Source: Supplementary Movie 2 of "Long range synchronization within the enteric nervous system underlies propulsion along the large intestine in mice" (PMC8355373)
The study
The authors film isolated whole colon from C57BL/6J mice in an organ bath (oxygenated Krebs solution, about 35 °C) while recording smooth muscle electrical activity at two sites, to infer how the enteric nervous system behaves during movement of contents.

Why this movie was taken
It is an expanded period of Supplementary Movie 1, in which the colon is distended by infusing fluid at the proximal (oral) end. Two extracellular suction electrodes sit on the mid colon, 1 mm apart along its length. No drug is mentioned. Top left: video of the colon, oral end left, anal end right. Below: voltage traces from Electrode 1 (orange) and Electrode 2 (blue); slower deflections can report junction potentials (muscle responses to nerve input), fast spikes action potentials. Right: map of gut diameter, oral left, anal right, with a vertical time scale; whiter means narrower (contracted), darker means wider. Both time bars are 1 s; there is no printed clock, and the start time within Movie 1 is not stated.

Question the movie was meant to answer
How does electrical activity at two nearby mid-colon sites compare, and how does it relate to wall movement?

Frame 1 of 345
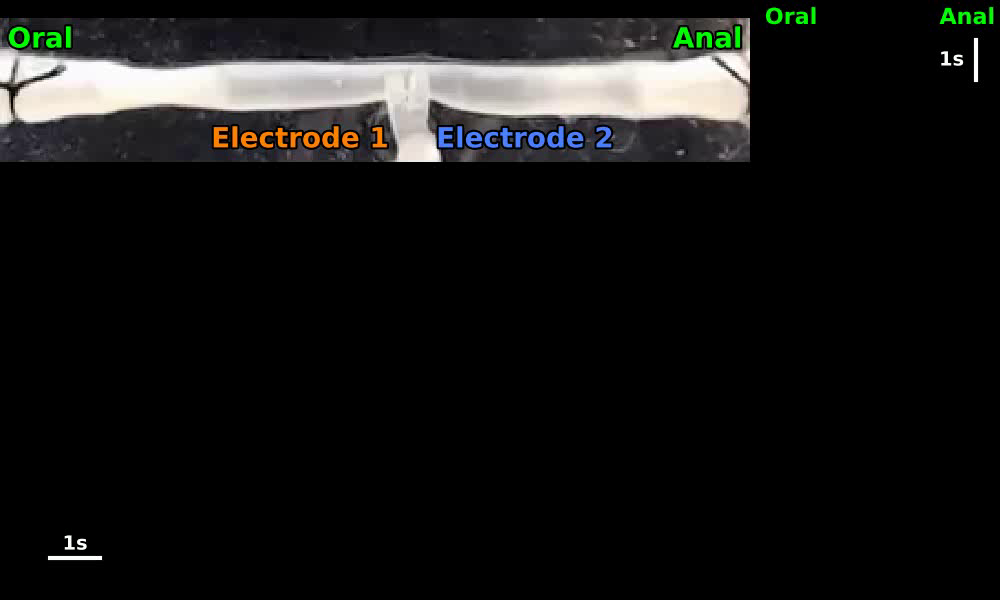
The isolated mouse colon is a muscular tube that carries its own nervous system. Circular muscle narrows it and longitudinal muscle shortens it, while the myenteric plexus between the two layers drives both. Interstitial cells of Cajal, coupled electrically to the muscle, contribute pacemaker activity. From other work, distension excites enteric sensory neurons and, in part, stretches mechanosensitive interneurons; ascending pathways then release acetylcholine and tachykinins to contract muscle orally, and descending pathways release nitric oxide and purines to relax it anally. Repeated coordinated firing of these circuits can produce propagating contractions that expel fluid. With two electrodes 1 mm apart, the experiment asks whether neighbouring muscle receives junction potentials in step, and how those potentials and any spikes relate to wall movement.

At this moment the colon appears distended and has no deep, occluding constriction. The wall on both sides of the mid-colon electrodes is translucent, consistent with a thin, stretched wall over fluid, whereas the tied ends are more opaque, probably from thicker or less stretched wall. A shallow narrowing in the proximal colon could be active contraction or resting shape; one frame cannot decide. The traces and diameter map are still empty, so the electrical state of the muscle is unknown.

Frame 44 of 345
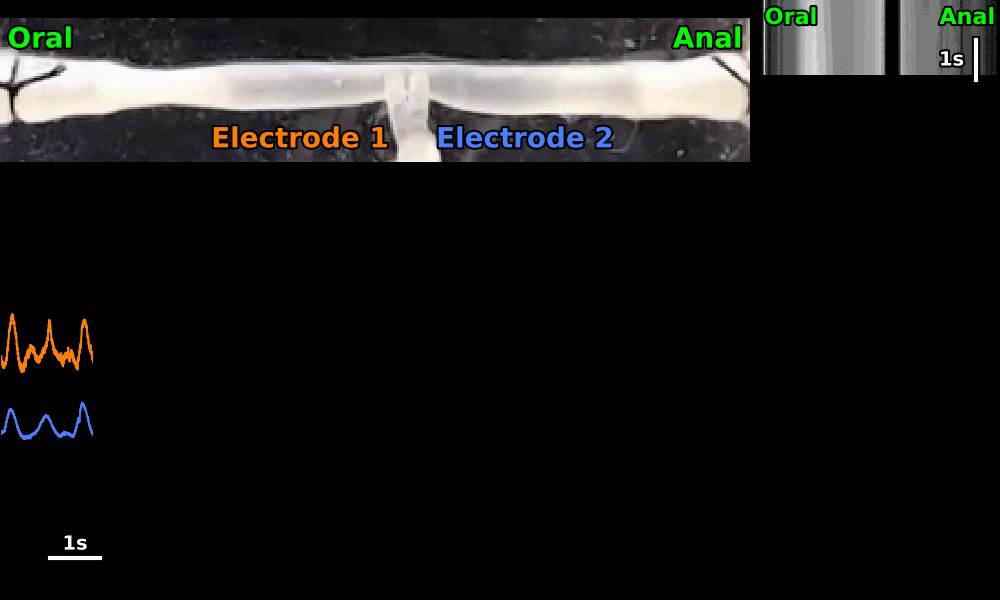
The mid-colon muscle is being driven rhythmically while the contraction itself is still confined to the proximal colon. Over about 1.7 s, both electrodes record three slow deflections roughly 0.65-0.7 s apart (about 1.5 Hz). They pair up nearly one for one across the 1 mm gap, so the two patches of muscle probably share a common drive. Repeated excitatory junction potentials from synchronously firing myenteric neurons fit best: in other work, mouse colonic motor complexes carry muscle voltage oscillations near 2 Hz in time with neural bursts and stop under hexamethonium [PMC7418536], whereas slow waves from interstitial cells of Cajal run nearer 15 per minute in rodent colon [PMC7806270]. Without a nerve blocker here, the traces alone cannot prove it. The waveforms are not identical: Electrode 1 has a sharper second peak and extra small ripples, so local input or electrode contact may differ. Neither site shows an unmistakable burst of action potentials.

The anal edge of the proximal narrowing already creeps anally, as the wall there whitens and slims slightly, which favours slow active shortening over a fixed resting shape. The wall beside the electrodes keeps its diameter. The dark mid-colon gap coincides with the electrodes, so it should not be read as dilation.

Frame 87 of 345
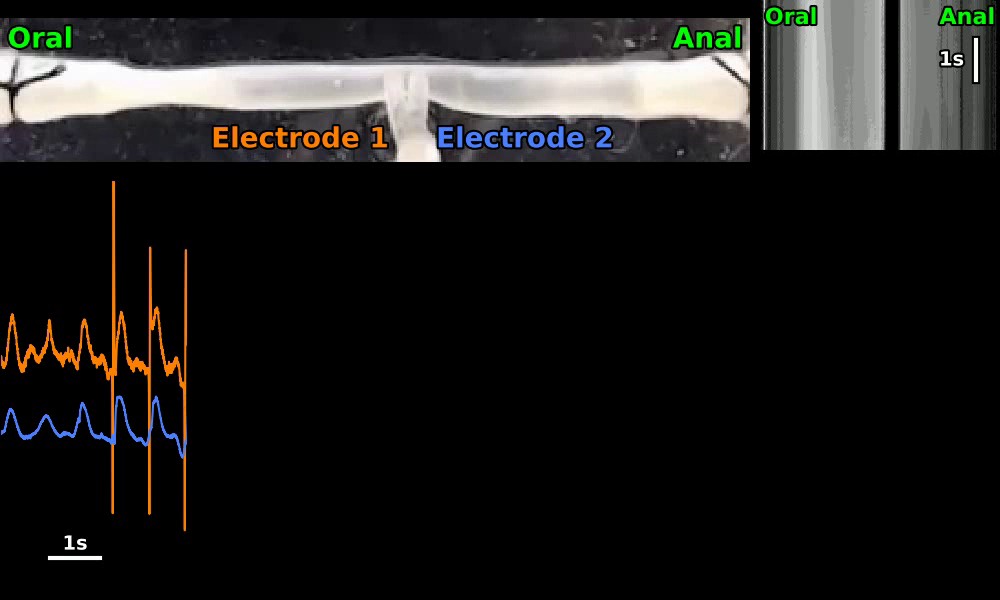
The muscle under Electrode 1 has now crossed its firing threshold, while the underlying rhythm stays the same. Three large, fast spikes, most simply read as smooth muscle action potentials, appear about 0.65-0.7 s apart, the same interval as the earlier deflections. The rhythmic drive has therefore probably not sped up; the muscle is responding more strongly to each cycle, through larger excitatory input, waning inhibition or stretch-induced depolarisation. Each spike sits at the foot of a slow deflection, and the first two slow peaks follow about 0.11-0.15 s later at both sites.

Electrode 2 shows taller, steeper slow deflections in step but no comparable spikes, so the sites share timing while spike recording differs locally. Weaker suction contact there could also hide spikes.

No contraction matches individual spikes. Well oral to the electrodes, the edge of the narrowed band keeps creeping anally and the wall there loses about 5% of its diameter, consistent with slow circular-muscle shortening. The wall beside the electrodes has not narrowed, so the muscle is firing ahead of the contraction.

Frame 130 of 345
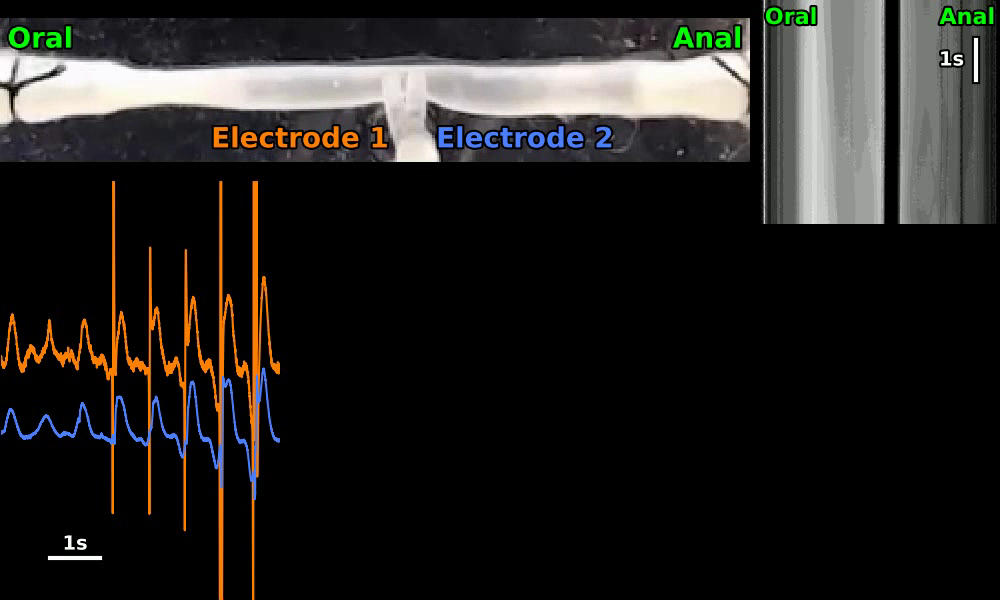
The excitatory drive to the mid-colon muscle is strengthening, probably because more myenteric neurons or muscle cells take part in each cycle, or because stretch has made the muscle more excitable. Over about 1.7 s, the slow deflections grow at both electrodes. Electrode 1's fast spikes run off the plot, and its latest cycle carries at least two spikes. The interval stays near 0.62-0.66 s, so the main change is in the strength of each cycle, not its rate.

Electrode 2 now shows small, sharp transients timed with Electrode 1's spikes. These could be local action potentials or activity picked up from 1 mm away. A downward deflection before each spike also deepens at both sites; since extracellular polarity is ambiguous, it is uncertain whether the upward peaks or these downward ramps are the depolarisations.

The proximal narrowing and opaque wall creep slightly anally, consistent with slowly building circular-muscle contraction. No separate twitch follows each spike, and no ring occludes the lumen.

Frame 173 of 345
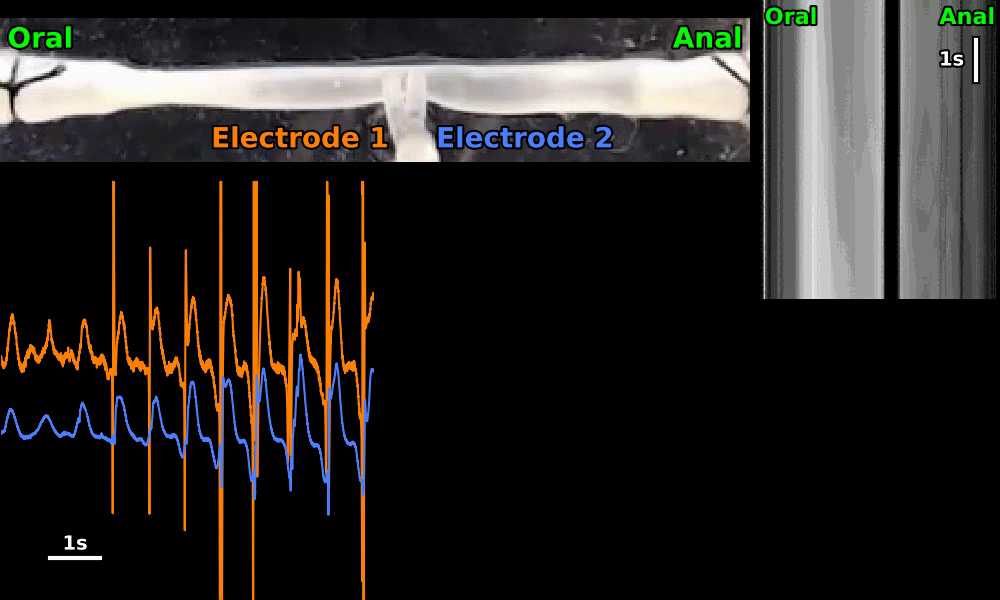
The mid-colon's rhythmic drive has probably levelled off, while the oral wall keeps slowly contracting. Three more cycles arrive about 0.65-0.68 s apart, and their slow deflections stay close to the size already reached at both electrodes. Recruitment of neurons or muscle may therefore be near its limit for this level of stretch, with the rhythm's source unchanged.

Spiking is less regular than the drive. In the first cycle Electrode 1's spike is much smaller and its slow peak is split, yet Electrode 2's slow deflection is as large as any so far; off-scale spikes then return. The timing is shared, but how muscle action potentials start or spread near Electrode 1 probably varies from cycle to cycle.

Oral to the electrodes, the wall turns more opaque and slightly slimmer, and the narrow band in the diameter map widens anally, which supports active circular-muscle shortening. The change is smooth, without separate twitches, so muscle tension probably sums across cycles. The anal side changes little.

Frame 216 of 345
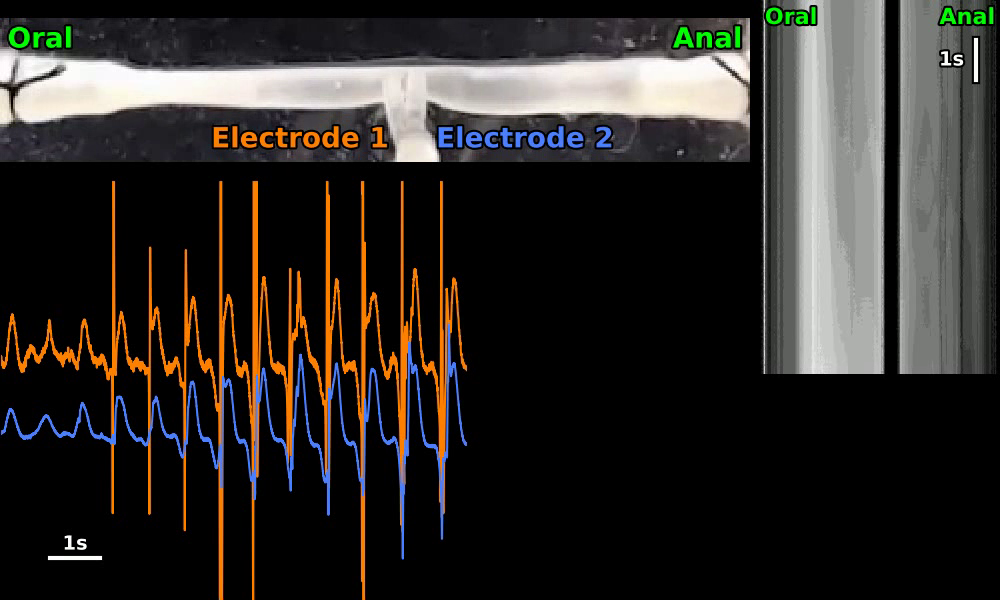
The muscle at Electrode 2 is probably now firing its own action potentials, so excitation across the 1 mm gap is being shared more fully. In the two new cycles, Electrode 2's sharp downward transients are its largest yet, and brief upward spikes ride on its rising slow deflections. Electrode 1's downward excursions are smaller than in the preceding cycle, so simple pickup explains Electrode 2's growth less well, although clipping prevents a full comparison.

The slow deflections keep roughly their earlier size, so my suggestion that recruitment was near its limit holds for them but not for spiking. Cycles now arrive about 0.72 s apart, slightly slower than before. The stronger response therefore still does not come from a faster rhythm.

Oral to the electrodes, the circular muscle probably keeps shortening: the wall whitens further and the narrow region in the diameter map spreads smoothly toward the electrodes. Neither spike pair produces a separate twitch, and the anal side barely changes.

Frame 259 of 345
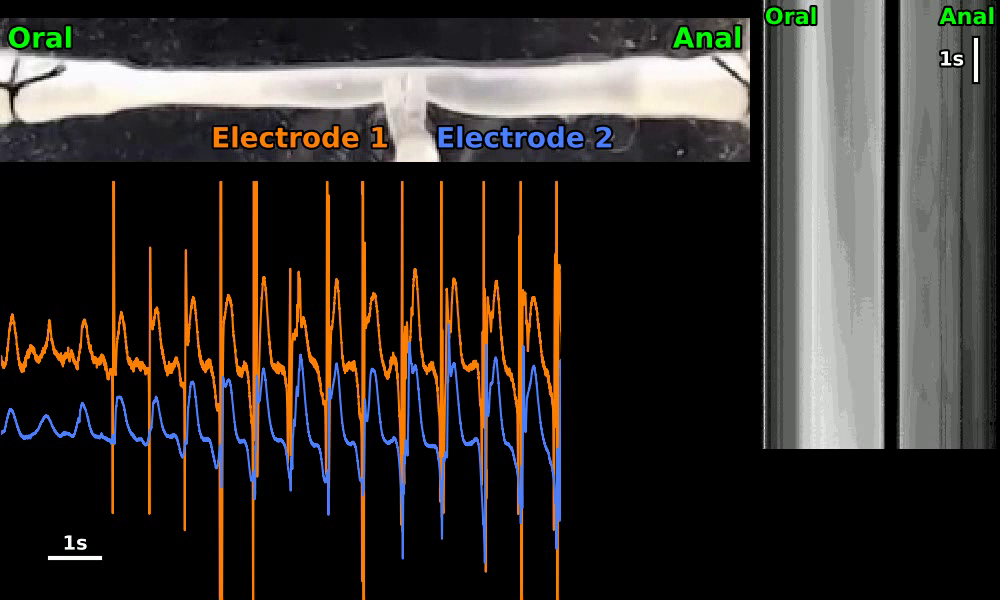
Both patches of mid-colon muscle probably now reach threshold on every cycle and fire more than once in some. Three more cycles arrive, each with fast spikes at both electrodes, and the latest two at Electrode 1 carry clear secondary spikes behind the off-scale one. The intervals are about 0.78, 0.69 and 0.67 s, so the slowing I noted earlier was brief variation and did not last.

The downward deflection before the spikes now begins earlier and falls more gradually, most clearly at Electrode 2 in the last two cycles. Because it leads into the spikes, it may be the depolarisation that brings the muscle to threshold, with excitatory junction potentials probably summing as more motor neurons fire. Recording polarity leaves this open.

The contraction front keeps advancing anally through the wall oral to the electrodes, which slims by about 5% in this interval without a twitch per cycle, as expected if tension sums. It has not arrived at the recording site: the wall just oral to the electrodes has almost its starting diameter. Strong firing there therefore comes ahead of local narrowing. The anal wall changes little, and no occluding ring has formed.

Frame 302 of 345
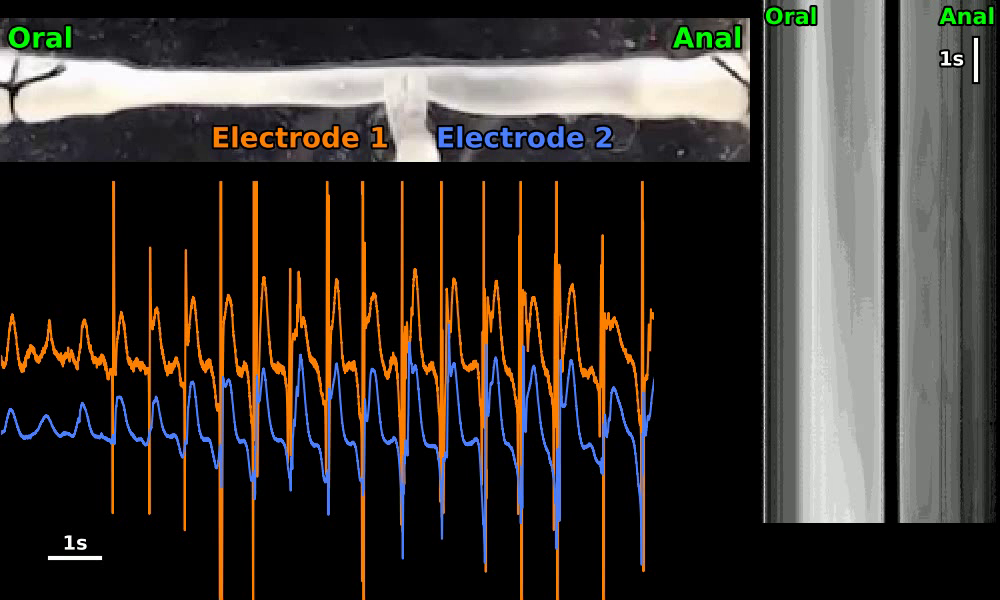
The shared drive to the mid-colon muscle falters for one cycle and then recovers at both electrodes together. Two cycles arrive, about 0.85 s and 0.72 s apart. The longer wait is the same at both sites, which favours a common source, probably a myenteric network, over two local rhythms.

In the late cycle the downward ramp at Electrode 2 is shallow, its sharp transient is small and its slow peak is lower, while Electrode 1 still spikes and then holds a broad, rippled plateau. My claim that both patches fire on every cycle was therefore too strong. In the next cycle both ramps plunge without a flat interval first, and Electrode 2's large transient returns. That pairing fits the ramp being the depolarisation towards threshold, though polarity remains uncertain.

The weak cycle brings no visible relaxation: the contraction front keeps advancing smoothly, as expected if muscle tension outlasts each cycle. The wall just oral to the electrodes now begins to narrow, by only 2-3%, several seconds after the muscle there started to spike. The anal wall barely changes.

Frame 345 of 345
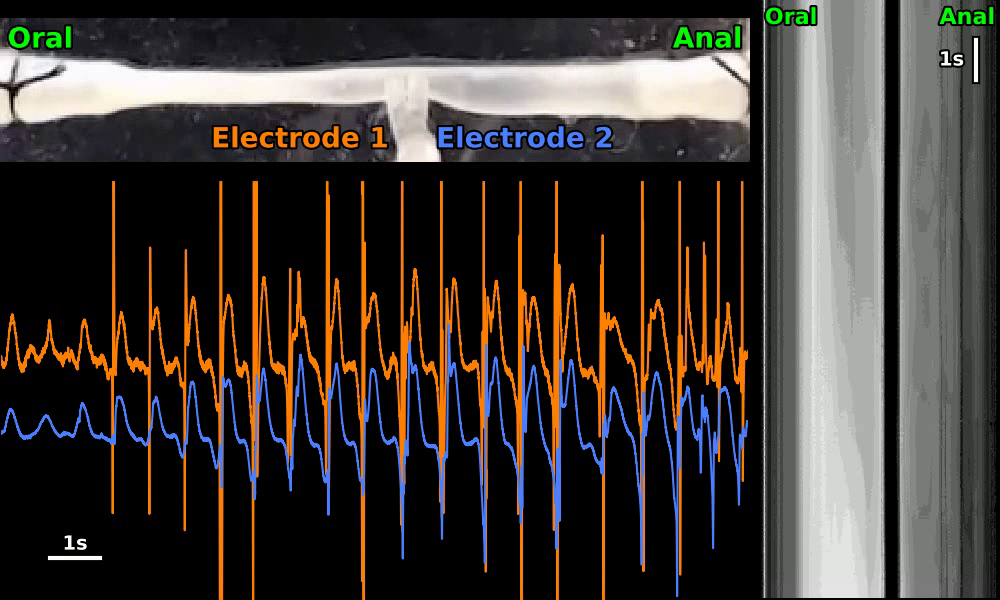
The shared drive to the mid-colon muscle loses its even rhythm and bunches into quicker discharges. After one cycle at the usual interval (about 0.69 s), in which Electrode 2 records its deepest downward ramp so far, Electrode 1's slow deflection carries an unusually tall, sharp peak, probably an extra action potential. Three more spike events at Electrode 1 then follow at intervals of about 0.46, 0.26 and 0.44 s. Electrode 2 shows a downward transient with each, so the patches mostly stay coupled. Electrode 2's transients now precede Electrode 1's spikes by up to roughly 0.1 s, so firing is no longer strictly simultaneous.

My view that excitation grows without a faster rhythm therefore fails for this last stretch. Extra myenteric volleys could cause it, as could muscle so depolarised that it fires again between inputs; this brief episode cannot show whether it lasts.

The contraction front keeps moving anally with no twitch matching the extra spikes. Midway between the proximal narrowing and the electrodes the wall is now about 30% slimmer than at the start, whereas just oral to the electrodes it has lost under a tenth. The anal wall barely changes. The movie ends with a contraction approaching the recording site and no visible occlusion.

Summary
The isolated colon turns fluid distension into a contraction that travels anally, and its enteric nervous system probably excites mid-colon muscle well before that contraction arrives. The movie lasts about 13.8 s by its time bar. In the first 2 s, mid-colon muscle shows small slow deflections every 0.65-0.7 s at both electrodes, without clear spikes. From about 2.1 s, muscle at Electrode 1 fires fast spikes at the same rhythm. The slow deflections grow until about 5 s and then level off, suggesting recruitment of neurons or muscle. Sharp transients at Electrode 2 become large from about 7.5 s, probably including local action potentials. One cycle weakens at both sites near 11.2 s, recovery follows, and discharges bunch from about 12.6 s. From the start, a contraction front creeps anally from the proximal colon. Wall midway to the electrodes slims smoothly by about 30%, but wall just oral to them narrows only from about 10.5 s, by under a tenth. Anal diameter changes little, and no occlusion or expulsion is seen.

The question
The movie answers most of it. The two sites, 1 mm apart, share the timing of nearly every slow deflection (frames 44-345), including the weak, delayed cycle (frame 302), so they probably share a drive. Spikes are less alike: they appear first and larger at Electrode 1 (frame 87), with clear Electrode 2 transients later (frames 216-259), and timing loosens at the end (frame 345). The coordinated activity starts while the contraction is still proximal and strengthens as it approaches (frames 44, 87, 173, 259, 345). Rhythmic diameter changes at the electrical frequency, if any, stay below about 0.5%, so no twitch matches individual cycles. In Supplementary Movie 1 the contraction begins several seconds before this excerpt, and its marked front reaches the electrodes about 4 s after it ends. The electrodes hide diameter at the recording site. No blocker was used, but about 1.5 Hz fits the neurogenic rhythm of mouse motor complexes (near 2 Hz, abolished by hexamethonium [PMC7418536]) far better than rodent colonic slow waves (about 15 per minute [PMC7806270]).

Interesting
1. Slow deflections grow nearly two-fold at Electrode 1 and two- to three-fold at Electrode 2, while their interval stays near 0.7 s until the end. A fixed-rate network may recruit more neurons, or stretch may sensitise the muscle. I am confident of the pattern, not the cause. Calcium imaging of myenteric neurons during infusion, with tetrodotoxin or hexamethonium, would test this.

2. In the final second or so, discharges bunch and Electrode 2 transients lead Electrode 1 spikes by up to about 0.1 s. If Electrode 2 is the anal one, excitation could locally run orally while contraction spreads anally. Confidence is low: few events, uncertain polarity and possible pickup. A denser electrode array over longer records would show the direction of spread.

3. Muscle spikes at the electrodes for about 8 s before the wall just oral to them begins to narrow. The network may be active along much of the colon while the contraction is still local, with fluid pressure or concurrent descending inhibition holding the distended wall open ahead of the front. Confidence is high for the order, low for the mechanism. Recording further anally with nitric oxide synthase and P2Y1 blockers, while measuring pressure, would distinguish these.

